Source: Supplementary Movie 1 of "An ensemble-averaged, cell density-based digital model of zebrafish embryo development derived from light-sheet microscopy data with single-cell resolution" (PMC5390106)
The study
The authors film whole zebrafish embryos with a home-built digital scanned laser light-sheet microscope, locate and track the cell nuclei, and combine several embryos into a reference model of cell density and movement, against which other embryos can be compared.

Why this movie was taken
It is an example of the raw imaging behind the model. One embryo is shown, presumably wild type, with its chorion removed, held in 0.1% agarose on a firmer agarose plug at 26.5°C. Cell nuclei are labelled with histone H2A-GFP (shown in grey); the cytoplasm can also give some signal. Each frame is a maximum intensity projection of a 3D stack, so depth is flattened. Recordings in the study start at the 8–64 cell stage and run about 16 h, with a full two-view stack about every 50 s; the interval between movie frames is not stated. No clock or scale bar is visible in the frames supplied; the yolk sphere is typically 650–700 µm across.

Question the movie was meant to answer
How do the number, arrangement and movement of cells, and the overall form of the embryo, change during early development?

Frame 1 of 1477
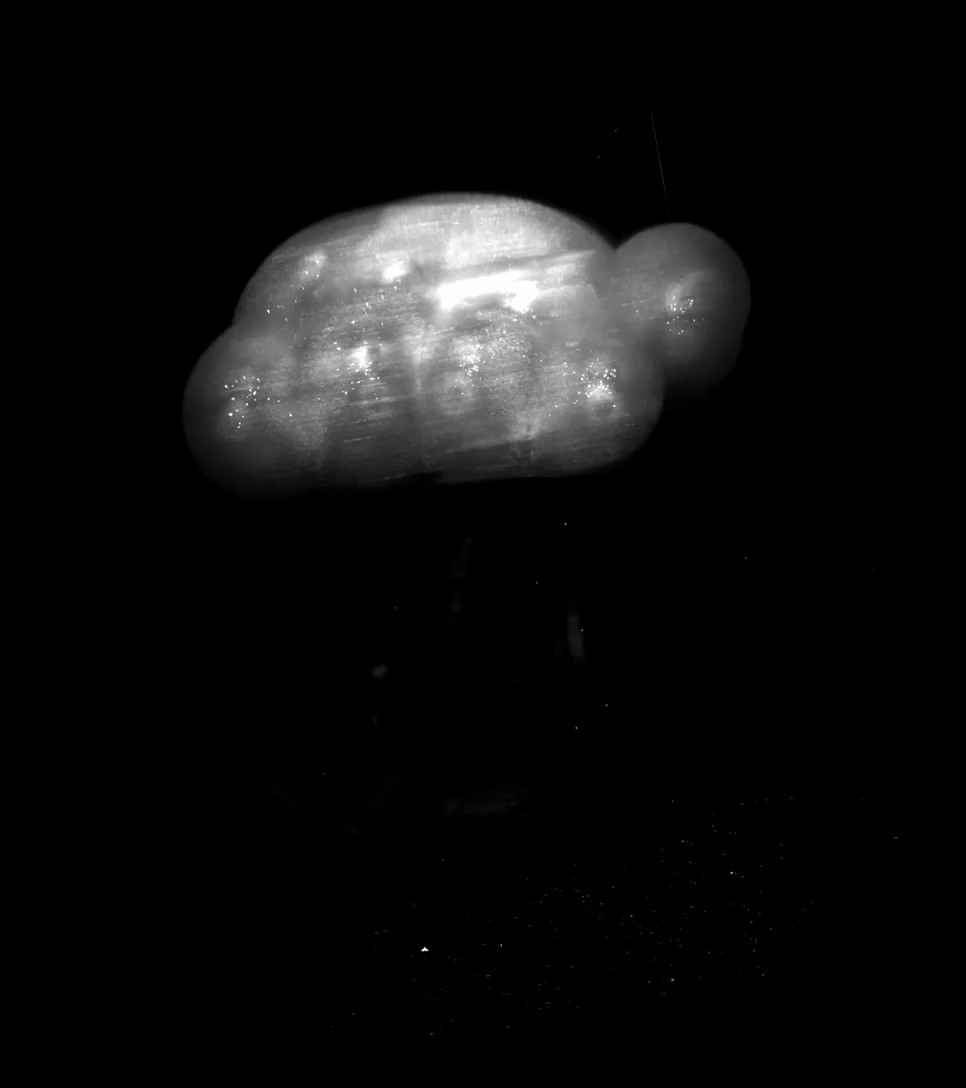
The system is a zebrafish embryo early in cleavage: a cap of large blastomeres sits on a single yolk cell, which is the dark region beneath them here because it carries little histone H2A-GFP. Cleavage at this stage is meroblastic, so only the cytoplasm at the animal pole divides. From other work, maternal products drive fast, nearly synchronous divisions about every 15 minutes, with little growth, so cells multiply while shrinking. Divisions then lengthen and lose synchrony around the mid-blastula transition, zygotic transcription rises, and epiboly and gastrulation spread and rearrange the cells over the yolk. The recording follows nuclei to ask how cell number, density and movement build the body.

The embryo now has only a few large cells, probably around the 8–16-cell stage, though overlap in the projection prevents a count. Individual blastomeres bulge as rounded lobes at the cap's margins, one protruding strikingly at one side, suggesting loose adhesion between them. H2A-GFP fills the cytoplasm broadly, consistent with a large maternal histone pool not yet taken up into chromatin. Clusters of bright specks lie inside several cells; they could be chromatin or protein aggregates, so I would not count them as nuclei.

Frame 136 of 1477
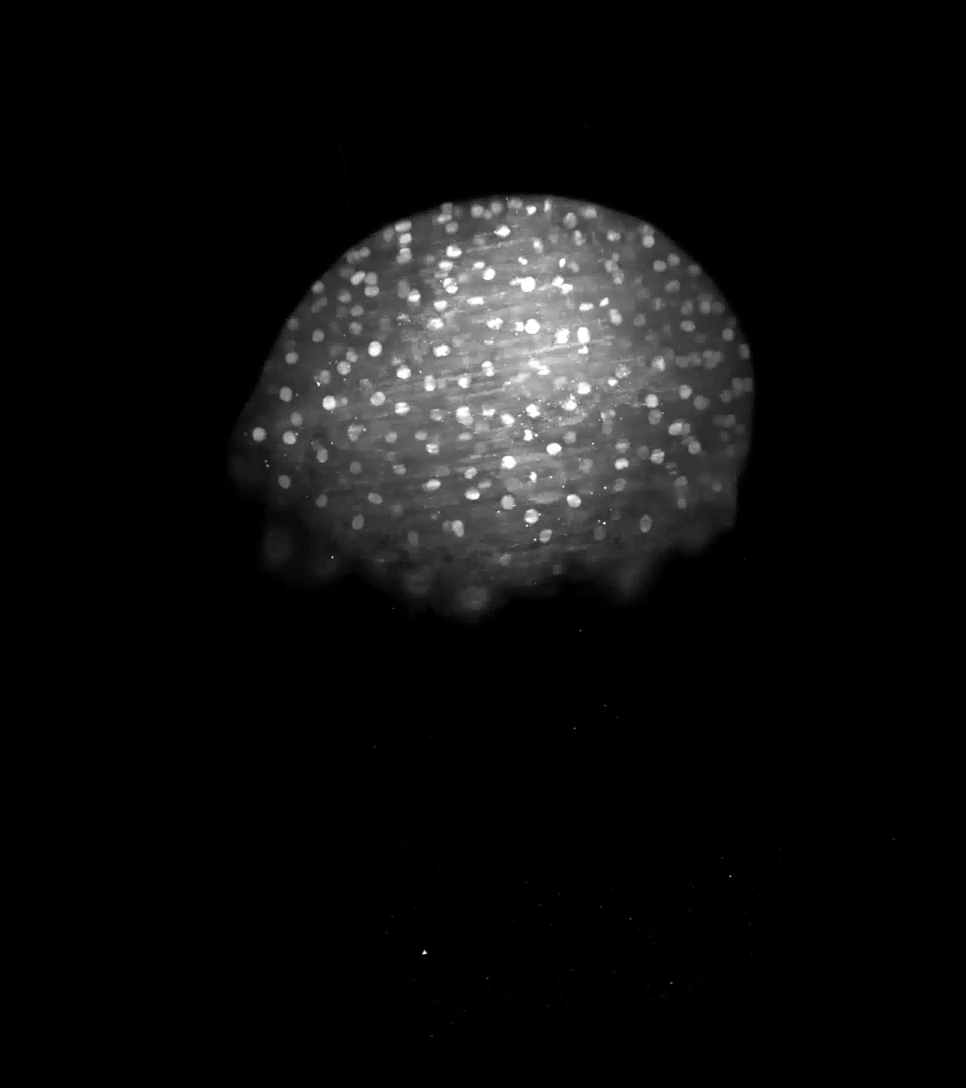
The embryo has cleaved from a few large blastomeres into a high mound of small cells, and histone is now concentrated in their nuclei. The bulging lobes merged into a smooth dome early on, probably as smaller surface cells packed and adhered more tightly. Distinct chromatin emerged only late, and in steps. Faint compact rods, consistent with condensed mitotic chromosomes, showed briefly among the upper cells and were lost again against the cytoplasm. About one cycle later nuclei appeared across the mound, condensed into bars in most cells at once, and re-formed as the larger round interphase nuclei seen now. Each round therefore shows chromatin more clearly than the last. Some small specks remain alongside them, supporting the earlier caution against counting specks as nuclei.

H2A-GFP in the cytoplasm has dimmed as nuclei brightened, as expected when multiplying DNA draws down a fixed maternal histone pool, though display scaling may contribute. In other work, this titration helps time genome activation. With roughly 200 nuclei visible, the embryo is probably approaching or entering the mid-blastula transition. Marginal cells still bulge over the yolk, whose lower part remains uncovered, so there is no clear epiboly yet.

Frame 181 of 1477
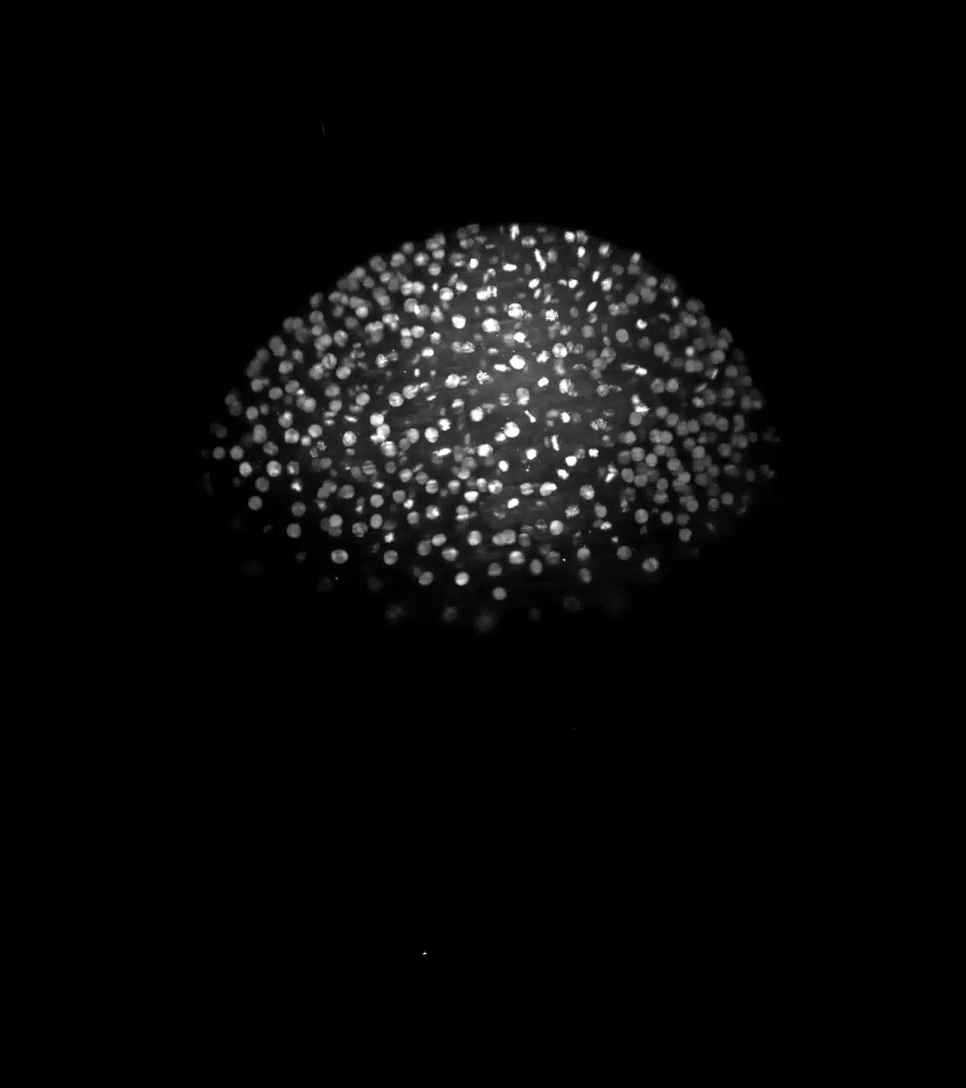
The blastoderm has passed through one full division as a travelling wave and is entering the next, so synchrony is giving way to staggered timing. Cells near the animal pole condensed their chromosomes first while those nearer the margin stayed round. Most cells then showed mitotic bars, and the upper cells had re-formed nuclei while many marginal cells were still dividing. Visible nuclei roughly doubled, to about 400. Now upper and central cells are again in mitosis, but the flanks remain in interphase. This fits the start of the mid-blastula transition, where in other work the checkpoint kinase Chk1 lengthens cycles as maternal replication factors become limiting.

Cytoplasmic H2A-GFP has fallen sharply against brighter nuclei, supporting continued histone titration. The mound has also lowered and widened, and its marginal bulges have smoothed, resembling the high-to-oblong change. The yolk remains mostly uncovered. Faint nuclei below the margin might belong to the forming yolk syncytial layer, but could simply be blurred marginal cells.

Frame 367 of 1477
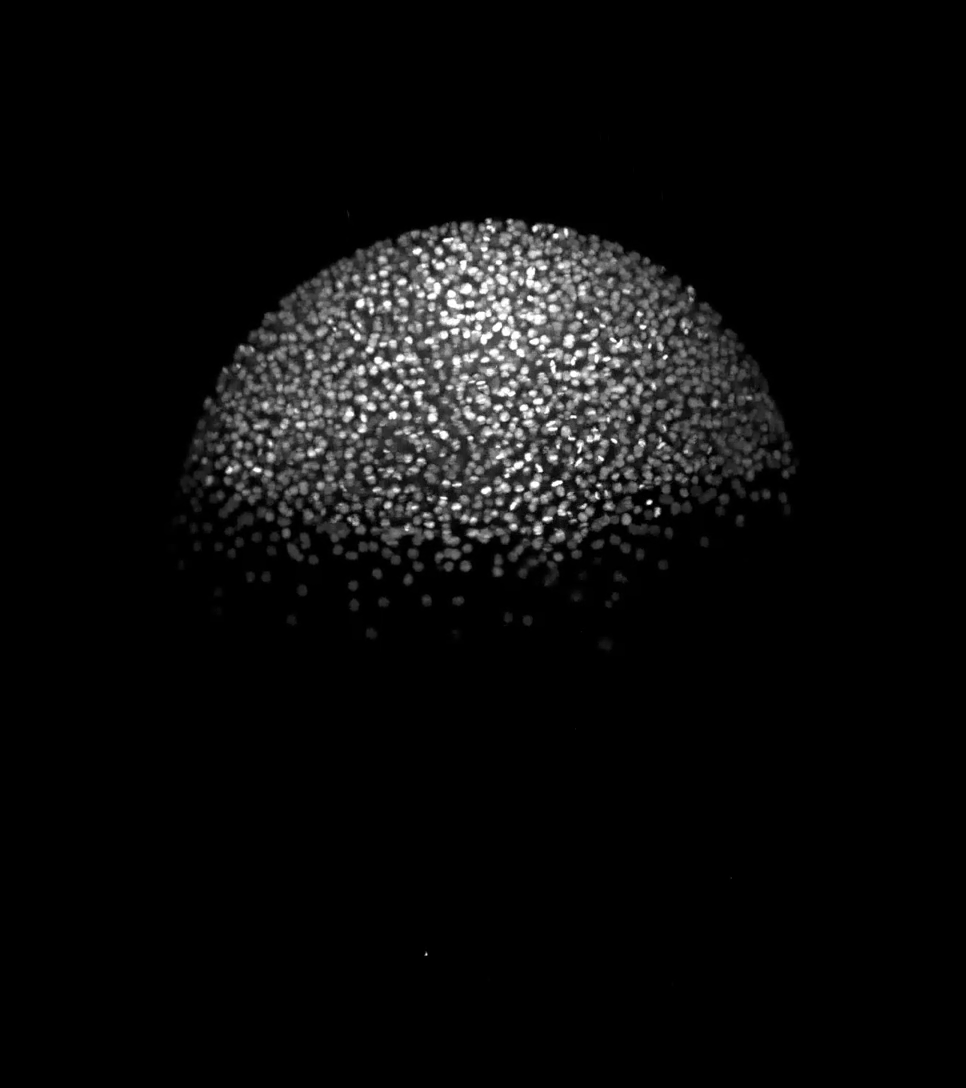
The blastoderm has moved from wave-like cleavage into slower, unsynchronised division. The previous mitotic wave finished at the margin after animal nuclei had re-formed; later mitotic figures became increasingly scattered among interphase nuclei. Visible nuclei now number roughly 1,000, though overlap hides many. They are smaller and closer together, as expected when cells divide without growing. This fits passage through the mid-blastula transition, when longer cycles give zygotic transcription more time, though the histone label does not report transcription.

The sparse nuclei below the margin now behave as a yolk syncytial layer, favouring that earlier interpretation over blurred cells. They passed through three shared mitoses. In the first, a row of faint nuclei all divided together while neighbouring marginal cells were still in interphase, breaking the animal-to-margin order and marking a separate compartment. The second was again nearly simultaneous. The third came after a longer pause and swept from one side to the other, consistent with mitotic signals spreading through shared cytoplasm. The nuclei are now round and dim, but permanent cycle exit is not established.

The blastoderm has broadened into a smooth dome continuous with the yolk's contour, suggesting sphere stage. Its dense edge has not advanced vegetally, so epiboly has not visibly begun.

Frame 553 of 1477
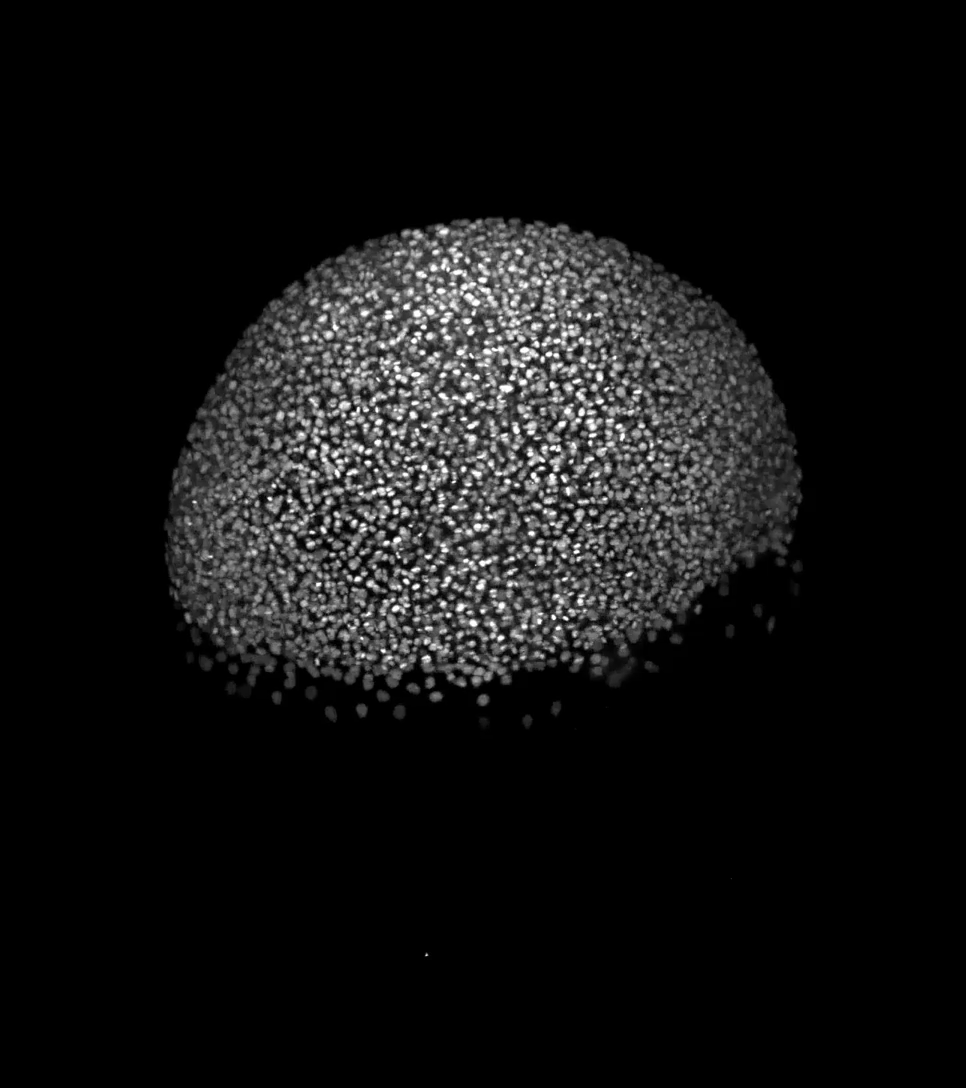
The embryo is now in epiboly, which the earlier notes could not establish: the blastoderm is spreading vegetally, and its margin has advanced from above the yolk's equator to beyond it across the visible face. The animal pole hardly moves while the covered area grows and the nuclei stay closely packed. In other work, deep cells intercalate outward and thin the blastoderm as the yolk domes beneath it; a surface projection cannot show that directly. Scattered mitotic figures show division continues, adding smaller cells.

The margin does not advance evenly. After an early, rapid spread, one flank slowed to less than half the rate of the other and had almost stopped by the end, so the margin now slants. A regional difference in tissue movement, rather than a general slowing of epiboly, would explain this.

The yolk syncytial nuclei behaved in two phases. Their vegetal limit first held nearly still while the blastoderm closed in, crowding them into a narrow band at its edge. Then they moved vegetally, just ahead of the margin. This probably reflects syncytial layer contraction, then microtubule- and actomyosin-dependent movement coupled to the enveloping layer. They show no new mitotic wave, strengthening the case for cycle exit.

The embryo is probably past 50% epiboly, nearer 60% on average given the slant, but no germ ring, shield or internalisation is clear.

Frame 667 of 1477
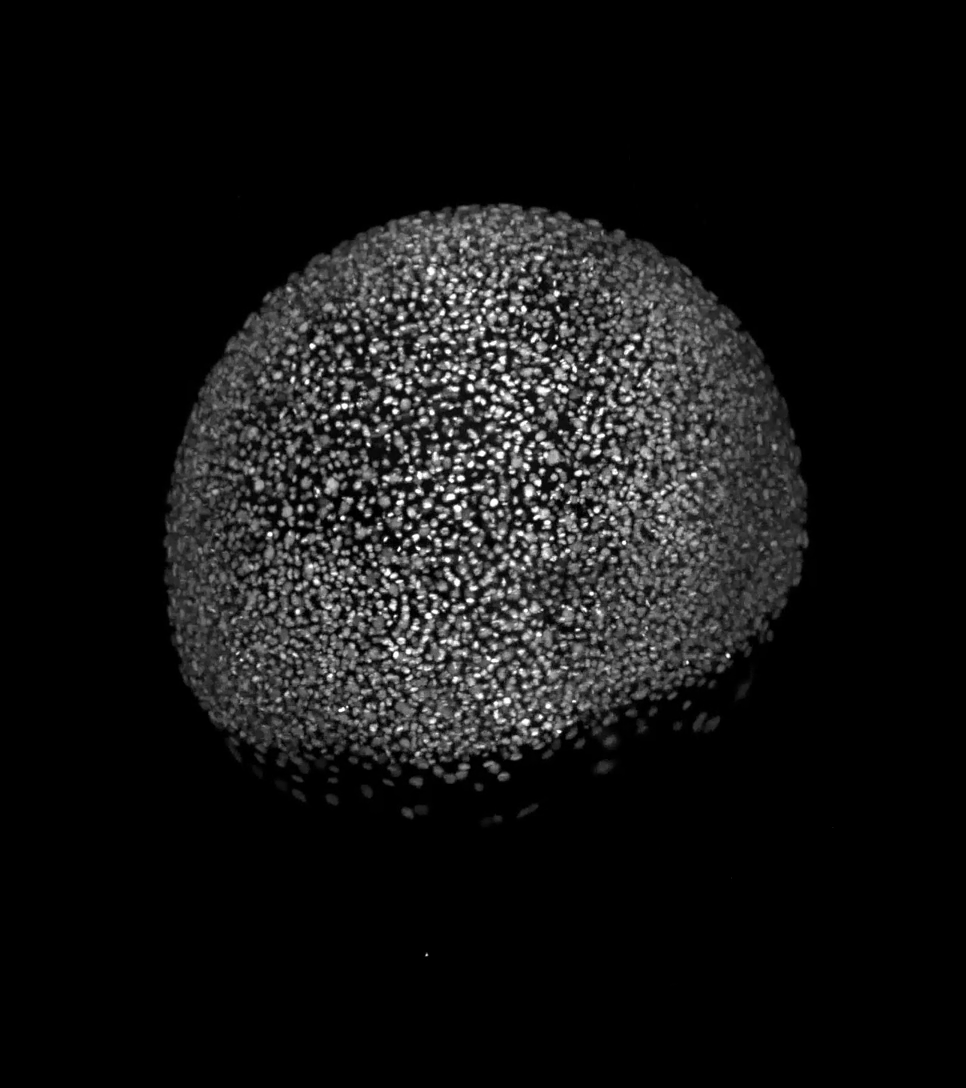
Epiboly continues, and the blastoderm is now reorganising internally, probably as gastrulation begins. One flank's margin, already lagging, stood still at the start of this interval and then advanced again at nearly full speed, while the rest kept moving. In other work, epiboly pauses as the germ ring and shield form, so this local halt may mark where cells turn inward most actively. The margin is now well past the yolk's equator, at perhaps 75% epiboly, lower on the side that never stopped. Syncytial nuclei keep a lead over it, supporting mechanical coupling; many have changed from round to elongated along the margin, perhaps stretched by circumferential tension in the syncytial layer. They still show no mitotic wave.

Nuclei toward the animal side have spread apart, opening dark gaps, while a broad marginal zone has become crowded with smaller, dimmer nuclei. The gaps fit a thinning deep-cell layer covering more yolk. The crowding fits a germ ring, where mesendoderm internalises beneath the epiblast and doubles the layers seen in projection, but no cells can be followed turning inward. Larger, dim nuclei among the small bright ones may belong to the flat enveloping layer.

The flank that paused also looks denser, possibly from early dorsal convergence, but viewing angle could contribute and no shield is recognisable.

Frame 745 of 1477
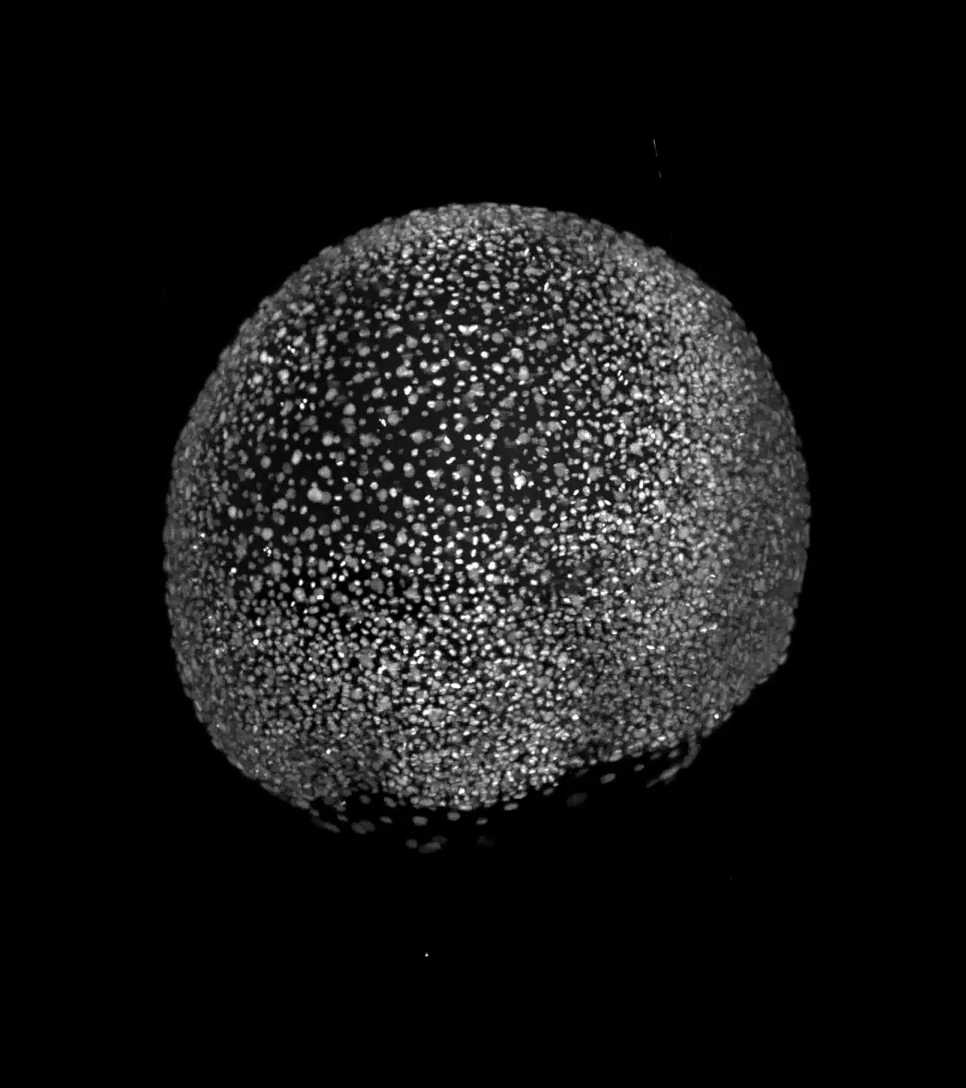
The embryo's cells are now redistributing across the yolk as well as covering it, as expected when gastrulation adds convergence to epiboly. The animal-side face has steadily thinned to widely spaced nuclei, while the flank that already looked dense has become more crowded, with only the opposite limb otherwise compact. This growing asymmetry strengthens the earlier hint of convergence and makes viewing angle alone less likely. The crowded flank is probably dorsal and the emptying face more ventral or lateral, though no shield or axis confirms that. Thinning also exposes larger round nuclei, likely enveloping-layer, but deeper yolk syncytial nuclei could contribute.

The margin has advanced all round, most visibly on the dense flank, probably to about 75–85% epiboly. Fewer syncytial nuclei show ahead of it, and their lead has narrowed, partly because the yolk curves away. An elongated group just ahead of the dense flank might be forerunner cells, or stretched syncytial nuclei seen edge-on.

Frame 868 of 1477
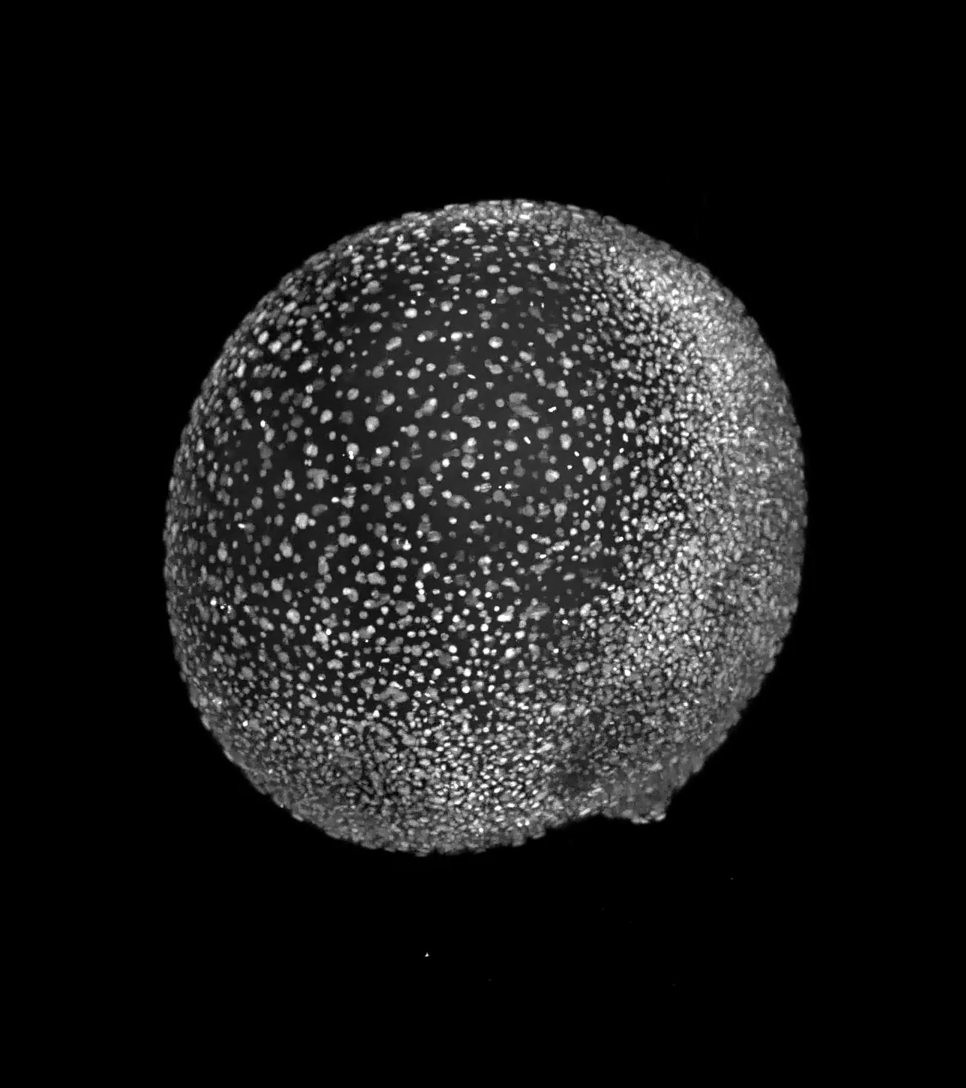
The embryo is finishing epiboly while convergence gathers its cells into a body axis. The syncytial nuclei ahead of the margin dwindled and then vanished from view as the margin rounded the vegetal side, so epiboly is probably near or at completion, although closure itself is hidden.

Cells on the dense flank have condensed into a band running from the animal side toward the vegetal pole, with a progressively sharper border beside the emptying face. This strengthens its dorsal identity; in other work, mediolateral intercalation and directed migration build such an axis. The cell stream splits by position. On the half of the face nearer the band, nuclei move vegetally and turn toward it, as converging lateral cells should. Nuclei nearer the opposite limb keep moving vegetally and away from it, while the marginal crowd shrinks toward the vegetal side. This fits lateral cells converging dorsally and ventral cells heading for the future tailbud. With deep cells sparse on the open face, its larger nuclei stand out, probably belonging to the enveloping and syncytial layers.

Late in this interval, a small nucleated bump appeared at the vegetal end of the dense band, possibly the dorsal blastopore lip or emerging tailbud, though yolk squeezed by closure could also lift it.

